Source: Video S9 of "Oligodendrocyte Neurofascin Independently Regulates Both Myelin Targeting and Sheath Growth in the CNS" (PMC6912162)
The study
The authors use zebrafish and mice to ask how the adhesion molecule Neurofascin, in oligodendrocytes (the myelin-making cells of the central nervous system), affects where myelin is made and how sheaths develop. Zebrafish are filmed live.

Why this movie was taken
It is the wild-type reference for comparison with nfascb ue56 mutants. An anaesthetised larva was imaged from about 3.5 days post-fertilisation; the view is the spinal cord from the side, anterior left, dorsal up. The single grey channel is membrane-targeted EGFP in oligodendrocytes and their myelin: the text says Tg(mbp:EGFP-CAAX), the video title says Tg(sox10:KalTA4, UAS:mEGFP). One panel, confocal z-stacks probably shown as projections. The printed clock runs 00:00 to 11:50 (hours:minutes), 72 frames, about 10 min apart. Scale bar 10 µm. No sheath is marked in the frames shown.

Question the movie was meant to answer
How, if at all, do the length and position of individual myelin sheaths change over about 12 h?

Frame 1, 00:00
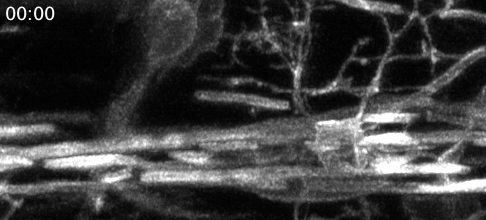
Oligodendrocytes in the larval spinal cord each extend processes onto several axons, wrap them, and lengthen each wrap into a myelin sheath. From other work, sheaths speed conduction, and unmyelinated gaps between neighbours can mature into nodes of Ranvier. Neurofascin in the oligodendrocyte is an adhesion molecule that could help sheaths grip the right axon and extend along it. This wild-type larva sets the baseline: do individual sheaths grow, shrink, or slide over 12 hours? Membrane-targeted EGFP shows oligodendrocyte membrane; axons are unlabelled, so their presence is inferred from the tubes around them.

Myelination is under way but incomplete. The ventral tract already carries many parallel sheaths, some ending abruptly with gaps beyond, and a short sheath lies alone just dorsal to it. More dorsally, thin branched processes suggest cells still exploring or linking to their sheaths. One process descends into the tract and meets a short, broad membrane patch, probably a young wrap on a large-calibre axon, though a sheet seen in projection could look the same. The brightest segments may have more wraps, or simply overlap in depth. A large, faintly outlined cell body sends a thick process into the tract; its identity is uncertain, possibly a neuron with off-target label.

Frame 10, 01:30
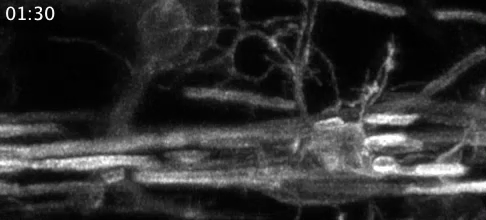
Over these 90 minutes, the oligodendrocyte's exploratory processes turn over quickly while established sheaths change slowly. The process rising dorsally from the broad membrane patch loses its upper reach and side branches, leaving a short, ragged tip by 01:30. Its horizontal bridge toward the neighbouring arbor persists to about 01:00, then breaks up, as new fine branches and loops appear nearby. This favours exploration over stable linkage. Rapid actin remodelling probably drives it, letting the cell sample axons and drop contacts it does not keep.

The lone sheath dorsal to the tract lengthens modestly at both ends, so it is growing rather than sliding. In the tract, one sheath extends posteriorly and another slightly anteriorly. The patch persists without clear lengthening, so its wrap remains unconfirmed.

Beside it, a hollow oval resolves by 00:20 and is smaller and rounder by 01:30, with weak membrane between it and the bright sheath behind. It could be a shortening wrap or a myelin swelling.

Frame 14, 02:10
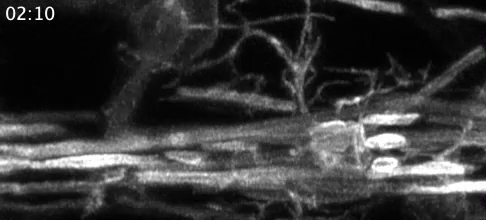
The oligodendrocyte keeps redirecting its exploratory membrane while nearby wraps diverge in fate. The process above the patch has regrown since its earlier loss and holds a long dorsal tip to about 01:50. It then loses that reach, and by 02:10 its branches spread mostly along the axon direction. The neighbouring arbor's arching contact also goes by 02:00, leaving a stub. Transient, actin-driven sampling probably continues.

Among the three wraps just posterior to the patch, the upper one is nearly unchanged, while the middle one loses its posterior end and becomes a short oval. That resemblance to the hollow oval beneath it favours local sheath shortening, though swelling remains possible. The sheath behind the lower oval advances anteriorly, narrowing the gap, perhaps into vacated axon. The lone dorsal sheath gains a little length anteriorly while its posterior end holds, again growth rather than sliding.

The patch's sharper, box-like outline makes an oligodendrocyte cell body a serious alternative to the young wrap I favoured.

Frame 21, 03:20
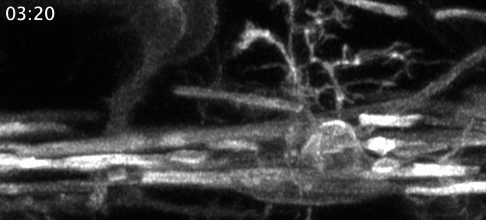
The oligodendrocyte keeps reallocating membrane between contacts. From 02:30 a new dorsal branch rises from the base of the process above the patch, and by 03:00 it spreads posteriorly in long, fine branches. The older branch hugging the tract shortens by 03:10 and is nearly gone by 03:20. The neighbouring arbor touches the lone sheath briefly around 02:30-02:40, then withdraws its long anterior reach into a thick, ruffled tip. The lone sheath survives that lost contact and still gains about 1 µm, so that branch was probably sampling rather than sustaining it.

The middle wrap shortens further, to about 3 µm, and becomes a compact, bright knob while the upper wrap keeps its length, strengthening the case for selective retraction. Its membrane may be compacting into less length, though swelling is not excluded.

The patch rounds into a dome, and a fine strand links it to that knob from 02:30. I now favour an oligodendrocyte cell body over my earlier young wrap; the strand could be its connecting process, or overlap in projection. Membrane wrapped around a neuron's cell body, which occurs at a low level in wild-type larvae (PMC5912901), is a third possibility.

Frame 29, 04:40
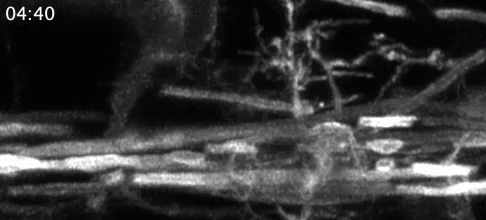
The lone sheath is now in a clear growth phase. It gains length at both ends, about a fifth in total over 80 minutes, while neighbouring sheath ends barely move, so its oligodendrocyte is spreading membrane along the axon rather than sliding the wrap. The arbor's stem now meets its posterior end at a thickened junction. This weakens my reading of that arbor as sampling only: the stem could supply the sheath, or merely cross it in depth.

Exploration continues above. The ruffled anterior tip shrinks to a knob by 04:00 and is lost among short new branches by 04:40, while posterior branches reach farther and one drops toward the tract. Loops between the arbors break up, leaving small membrane remnants.

In the tract, two sheaths advance slightly anteriorly. The middle wrap stops shortening and reopens into a dimmer, hollow lens, so my suggestion of continued compaction looks wrong; a short sheath or a swelling remains possible. The lower oval keeps shrinking.

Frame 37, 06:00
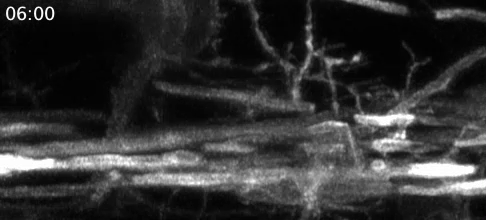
The arbor above the lone sheath is pruning exploratory branches while keeping a few longer-lasting ones. Its bushy crown resolves by 05:50 into two long, nearly bare dorsal processes, and its posterior branch, which had reached farthest, withdraws in steps to a blunt stub. The stem stays joined to the lone sheath throughout, favouring a supplying process over a chance crossing. That sheath gains about 1 µm, mostly anteriorly, so its growth has slowed.

A fine process appears at the anterior end of the upper wrap by 05:10, and by 05:50 a continuous arch joins this end to the arbor's stem. It may link them within one cell, or be a new contact seen in projection. From 05:10 a bridge also joins the posterior ends of the upper and middle wraps, brightens by 05:30, then becomes ragged, suggesting membrane remodelling between them. The middle wrap now extends its posterior end again, by about 0.7 µm, so its earlier shortening is partly reversing. The lower oval instead shrinks to about 2 µm, while the bright sheath behind lengthens slightly at both ends. Neighbouring sheaths therefore still follow separate fates, without clear sliding.

The dome dims to a cap and one slanting edge as membrane brightens beneath it toward the ventral side, so its material may be moving ventrally.

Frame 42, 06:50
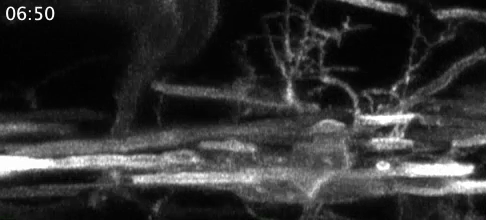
The arbor is reshaping itself quickly while the sheaths below change slowly. Its two long dorsal processes were less durable than they looked at 06:00. At 06:20 they meet the lone sheath side by side. The posterior one then thins into faint strands, while the anterior one loses its dorsal reach and gathers into a bright swelling by 06:40. Ten minutes later fine branches spread from the same stem, suggesting withdrawn membrane is reused for new exploration.

The branch descending toward the dome is gone by 06:40, but the arch to the upper wrap persists and thickens. That favours a stable connecting process over a passing contact, although whether it still joins the lone sheath's stem is unclear. Another process above the upper wrap's posterior end grows dorsally and branches.

The upper wrap holds its length, but the lone sheath keeps growing, by almost 1 µm shared between its two ends. The bright sheath behind the shrunken oval advances slightly anteriorly, with little change at its posterior end. So sheaths extend steadily while the processes above them turn over, again without clear sliding.

Below the fading dome, a V of membrane sharpens across the ventral edge of the tract, probably the mouth of a ventrally directed process.

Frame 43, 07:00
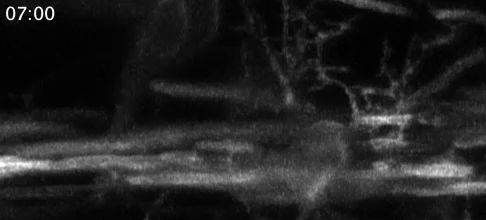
The wraps hold their positions over these ten minutes while the oligodendrocyte keeps remodelling the fine membrane around them. All membrane dims and softens together, pointing to a focus or signal change rather than myelin loss, so the fading posterior half of the lone sheath is not evidence of retraction. Its anterior end, both ends of the upper wrap, and the posterior end of the bright sheath stay in place, so none shows convincing growth or sliding.

The bridge between the upper and middle wraps is still there, but the blur is too strong to tell whether its slender strands remain separate. Above the upper wrap, the dorsal process now carries a separate upright branch on its anterior side, consistent with continued actin-driven sampling. The arch to the upper wrap remains but is more angular, supporting a lasting connection with a flexible path. The lower oval is too blurred to tell whether it is still shrinking.

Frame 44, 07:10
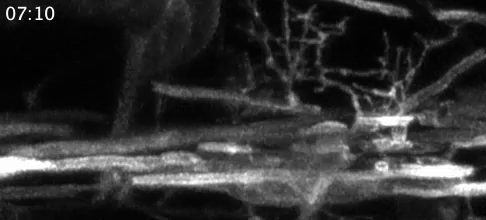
The wraps are intact and holding position as focus and signal recover, so the widespread dimming at 07:00 was not myelin loss. The lone sheath is again continuous to its thickened junction with the arbor's stem and slightly beyond, with its anterior end in place. The upper wrap and the bright sheath also keep their ends, with no convincing growth or sliding.

The bridge between the upper and middle wraps resolves into at least two strands with faint membrane between them. It may be a membrane sheet or a set of short processes joining the two wraps.

The lower oval is now a small, sharp ring about 2 µm across, still separated from the bright sheath. This fits a wrap retracted almost to a remnant, but also a vesicle or myelin swelling.

A horizontal branch from the arbor now reaches the upright branches above the upper wrap, probably renewed exploratory contact, although part of it may have been too dim to see before.

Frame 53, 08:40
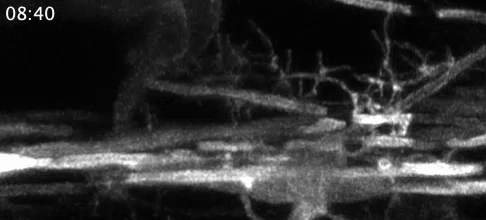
The oligodendrocyte membrane above the tract withdraws again, while sheaths below keep or slightly extend their lengths. The dense crown over the lone sheath thins by 08:00, leaving the arch to the upper wrap with a few dorsal branches, which shorten by 08:40. The stem into the lone sheath is lost too, yet that sheath gains at both ends, reaching about 22 µm. So that stem was probably not its essential supply, as I had favoured; a finer or out-of-plane process could be.

Above the upper wrap, a process climbs to the dorsal sheath by 07:20-07:30 and is still there at 08:40, a more lasting contact than most.

Ventrally, the V below the dome opens by about 08:00 into a trunk some 4-5 µm wide that leaves the tract. The dome above fades to a short, lens-shaped segment. These changes weaken my cell-body reading of the dome; the trunk may be a thick process or the edge of a cell lying deeper.

The middle wrap turns from ragged to smooth and extends slightly anteriorly, suggesting stabilisation. Its bridge to the upper wrap narrows, then regains a second strand. The ring stops shrinking, weakening the case for continuing retraction. The bright sheath extends modestly posteriorly.

Along the ventral tract, a process descends from a newly bright junction on a sheath, perhaps its connection to a cell body.

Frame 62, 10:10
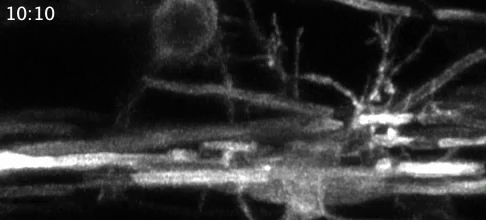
While the oligodendrocyte pulls in fine membrane, a separate cell in the dorsal cord rounds up. Its thick process to the tract tapers from about 09:10 to a faint strand by 10:10, perhaps withdrawal before division or death. This weakens my neuron reading, though its identity is unproven.

Above the upper wrap, branches collapse into bright swellings by 09:40, then dorsal processes regrow, suggesting membrane reuse. The climbing process falls short of the dorsal sheath at 09:40 before reaching up again, so that contact was less lasting than I suggested. The arch thickens and sheds side branches.

The upper wrap holds. The middle wrap turns ragged as its bridge condenses into a bright bead, undercutting my claim of stabilisation, while the sheath behind it steadily advances anteriorly. The ring fills in without shrinking. The lone sheath gains slightly, and a ventral sheath extends posteriorly past its descending process with its anterior end nearly fixed, favouring growth over sliding.

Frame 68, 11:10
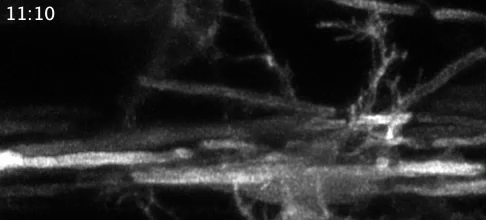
The rounded dorsal cell appears to divide: its hollow outline collapses by 10:20, two membrane masses lie side by side at 10:30-10:40, and a faint process extends toward the tract again by 10:50. That favours rounding for division over death and argues against a neuron. Because the cell lies partly out of view, two daughters are not proven.

The arch to the upper wrap shortens steadily to a thin remnant, so it was not the stable connection I proposed. The wrap keeps its length regardless, perhaps supplied elsewhere. Ragged membrane beyond its posterior end condenses at 10:30 and vanishes by 11:00, probably a failed extension or passing branch. The bead reopens into a thick bridge to the middle wrap. Dorsal processes sweep anteriorly under the dorsal sheath at 11:00, then partly withdraw.

The lone sheath and the sheath behind the middle wrap gain slightly anteriorly, and the ring and the sheath behind it hold. Sheath positions thus remain far steadier than process contacts, without clear sliding.

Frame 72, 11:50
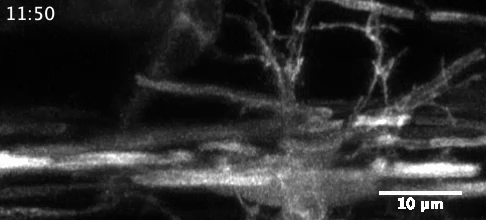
The oligodendrocyte rebuilds its exploratory arbor as the movie ends, while one wrap below it shortens again. Several dorsal branches fan out above the lone sheath by 11:30, and by 11:50 their stem appears to continue past it into a broad, funnel-shaped band of membrane that leads to the ventral trunk. No dome outline remains there, so this supports one cell spanning the tract more than a cell body at the dome. It also suggests that the stem I once read as supplying the lone sheath may only cross it.

A branch beneath the dorsal sheath reaches anteriorly to the regrown crown. The bridge between the upper and middle wraps thins at 11:40 and is essentially gone by 11:50. The upper wrap keeps its length, but the middle wrap dims and shrinks to about 2.5 µm, roughly half its length at 11:00, mostly from its posterior end. A new fine arch touches the sheath behind it at 11:40, then shortens, probably another brief contact. That sheath extends anteriorly a little more.

The other main sheath ends barely move; the brief dimming at 11:20 is imaging. Across nearly 12 hours, sheaths lengthened or shortened at their ends without convincing sliding, although several cut off by the field cannot be judged. Neurofascin's role needs the mutant comparison.

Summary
Oligodendrocytes sampled their surroundings with fast, probably actin-driven processes while their myelin sheaths changed slowly at the ends. Dorsal branches grew, touched neighbours and collapsed within tens of minutes, then fanned out again by 11:50. The lone dorsal sheath lengthened throughout, fastest before about 05:00, from roughly 11 to 22 µm by 08:40 and 24 µm by 11:50, gaining somewhat more anteriorly. It kept growing after losing an apparent supplying stem, so that process may only have crossed it.

Wraps beside the dome had different fates. The upper one roughly kept its length. The middle one shortened from about 6 to 3 µm by 03:20, recovered to nearly 5 µm by 06:50, then shrank again to about 2.5 µm after 11:00. The lower oval shrank to a 2 µm ring by about 06:00 and then stayed that size, either a retracted wrap or a swelling. The bright sheath behind it grew from 5-6 to about 9.5 µm. The dome faded after 03:20 as a broad membrane trunk opened ventrally below it; a cell body, a thick process and wrapping of a neuron's cell body (PMC5912901) all remain possible. A dorsal cell rounded up and apparently divided between 10:10 and 10:50. Axons were unlabelled, so ensheathment is inferred throughout.

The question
Individual wild-type sheaths changed length while their positions stayed largely fixed. The lone sheath about doubled in length by extending at both ends (00:00, 03:20, 08:40, 11:50), which is growth rather than sliding. The bright sheath behind the ring also grew at both ends, by about 3 µm after 03:20. The middle wrap shortened, recovered and shortened again (00:00, 03:20, 06:50, 11:50), and the sheath behind it advanced nearly 3 µm toward it after 06:50. The upper wrap's ends both shifted about 1 µm anteriorly between 02:10 and 08:40. Neighbouring ends did not move together, so whole-tissue drift is unlikely, but a small slide cannot be told from growth at one end matched by retraction at the other. The movie answers the question partly: growth and retraction are clear for a few sheaths, but overlap in projection and the field edges hide others. It cannot show Neurofascin's role without the mutant.

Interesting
1. The gap between the two dorsal sheaths narrows from about 4 to 2.5 µm (02:10, 11:50), possibly an early node. I am fairly sure of the narrowing, but unsure of its meaning. Labelling axons, sodium channels and paranodal Caspr would test it.

2. The middle wrap shortens, recovers and shortens again while its neighbours follow other courses. Sheath loss may thus be reversible and decided locally, perhaps by axonal activity or calcium. In other zebrafish work, oligodendrocytes repeatedly ensheathed the same axon before any sheath stabilised, independently of neuronal activity (PMC10198724). My confidence is moderate, because bridging membrane could mimic regrowth. Sparse single-cell labelling with axonal and calcium reporters, plus electron microscopy of the ring, would separate retraction from swelling.

3. The dorsal cell with a thick process to the tract rounds up and apparently divides (10:10-10:50). It could be a progenitor or radial glial cell expressing the transgene. I am moderately sure of division and unsure of identity. A nuclear histone reporter with progenitor and glial markers, followed by tracking of the daughters, would test both.

